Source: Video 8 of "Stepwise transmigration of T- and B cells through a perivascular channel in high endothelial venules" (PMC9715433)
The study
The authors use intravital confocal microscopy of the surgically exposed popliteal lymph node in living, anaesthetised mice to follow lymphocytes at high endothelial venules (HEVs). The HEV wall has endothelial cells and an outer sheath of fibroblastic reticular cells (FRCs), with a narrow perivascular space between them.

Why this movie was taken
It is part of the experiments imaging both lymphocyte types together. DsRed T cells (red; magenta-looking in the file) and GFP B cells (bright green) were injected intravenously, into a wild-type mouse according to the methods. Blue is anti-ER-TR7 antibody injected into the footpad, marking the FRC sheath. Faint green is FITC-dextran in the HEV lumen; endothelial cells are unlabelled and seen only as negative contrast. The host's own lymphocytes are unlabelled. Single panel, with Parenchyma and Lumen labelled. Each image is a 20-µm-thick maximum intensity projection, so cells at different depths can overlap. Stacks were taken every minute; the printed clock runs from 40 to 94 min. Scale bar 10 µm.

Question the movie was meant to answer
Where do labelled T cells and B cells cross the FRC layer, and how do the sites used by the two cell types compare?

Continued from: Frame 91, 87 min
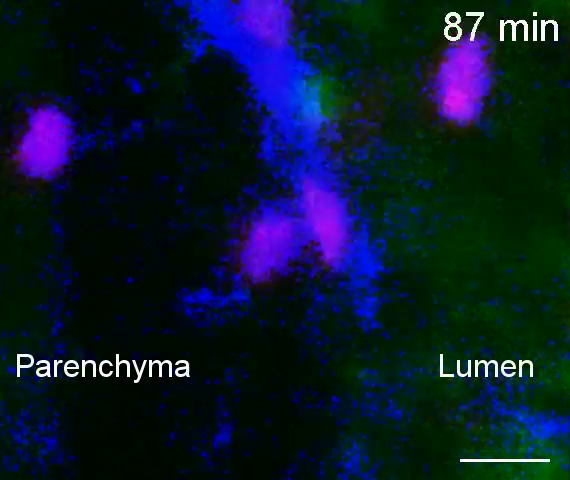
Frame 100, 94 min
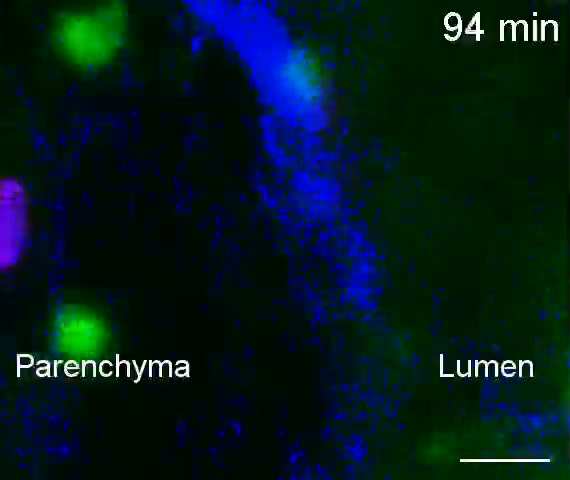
The shared exit stretch goes quiet after T cell #2, which shrinks at 88 min and is out of view by 89. The T cell left in the sheath does not exit: it moves about 4 µm back along the wall by 88 min, then holds there while fading on the luminal side, so being next in the gap was not enough. A B cell on the luminal face drifts about 2–3 µm per minute away from the site and is lost at 90 min; that cell or another then appears nearer the site at 91 and again moves away over dense ER-TR7, without crossing.

A bright B cell probably exits the neighbouring vessel instead. It abuts the far ER-TR7 strand at 90 min, spans it at 91–92 and lies largely beyond it by 93, then draws back about 1 µm, although depth overlap could mimic this. Another B cell appears beside the dense sheath's parenchymal face and moves about 10 then 4 µm away from it; its crossing was unseen.

ER-TR7 remains patchy but without an obvious lasting hole. In this movie, the two marked T and two marked B cells left through one short stretch, supporting shared, local exit sites, probably with small or transient gaps.

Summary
The HEV lets blood lymphocytes into the node through two barriers, endothelium and then the FRC sheath. The endothelium is unlabelled, so only the sheath step is resolved here. Labelled T and B cells crept along the luminal side of the wall at a few µm per minute, sometimes 10 or more, consistent with crawling, and gathered repeatedly where the dense ER-TR7 layer ends. A dim T cell probably slipped out beside that stretch at 46–48 min. T cell #1 emerged there at 48–49 min and B cell #1 at 52–53 min. B cell #2 engaged at 58 min, pushed its front out at 60 and cleared the sheath by 62. A T cell, possibly T cell #2, lodged at about 79 min and stalled; T cell #2 exited at 86–87 min. Many others touched or bypassed this stretch without crossing. Both B cells then ran mostly along the venule before leaving view. After 87 min the stretch went quiet, while a B cell probably exited a neighbouring vessel at 90–93 min.

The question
The movie answers the sharing part. T and B cells crossed through the same short stretch of FRC sheath: T cell #1 (48–49 min), B cell #1 (52–53), B cell #2 (59–62) and T cell #2 (86–87). Their first positions outside the sheath all lie within about 3 µm of one another, less than one cell width, and the authors' arrows mark the same spot for all four over nearly 40 min. So T and B cells can share a site, in no fixed order. A single pore is not shown, because a 20-µm projection hides separation in depth. Four marked exits in one wall segment, ambiguous tracking in clusters and unlabelled host cells cannot show how exclusive or common shared sites are, or whether either type also has its own; the probable early T cell may have left some 8–10 µm back along the wall.

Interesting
1. A T cell, possibly T cell #2, held in the sheath for several minutes before T cell #2 moved about 5 µm out in one; B cell #2 took about four minutes from engagement to clearance. In the wild-type examples of the study's Video 2, a T cell is labelled as taking 1 min and a B cell 2 min. The sheath may be a rate-limiting squeeze, perhaps at the nucleus, or the wait may be for the right spot. Low to moderate confidence: identities could be swapped. Test with nuclear labels, faster thin-section imaging and myosin II inhibition.

2. T cells slid along thin ER-TR7 (57–60 min) without exiting, and followers at the shared stretch often failed to cross. Sparse matrix and crowding may be insufficient without local cues or FRC openings. From other work, lymphocytes also follow one another through discrete endothelial exit ramps (PMC8487881), so the two layers' sites may be aligned. Moderate confidence in the behaviour, low in the cause. Test by mapping chemokines, FRC membrane, endothelium and exits together.

3. ER-TR7 looked continuous after exits, and dextran more than doubled in the lumen at 62 min without rising in the adjacent parenchyma. Gaps may be small or quickly closed, and the wall may pass cells with little leakage. Low to moderate confidence, because projection can hide holes. Test with membrane-labelled FRCs, correlative electron microscopy and graded tracers.

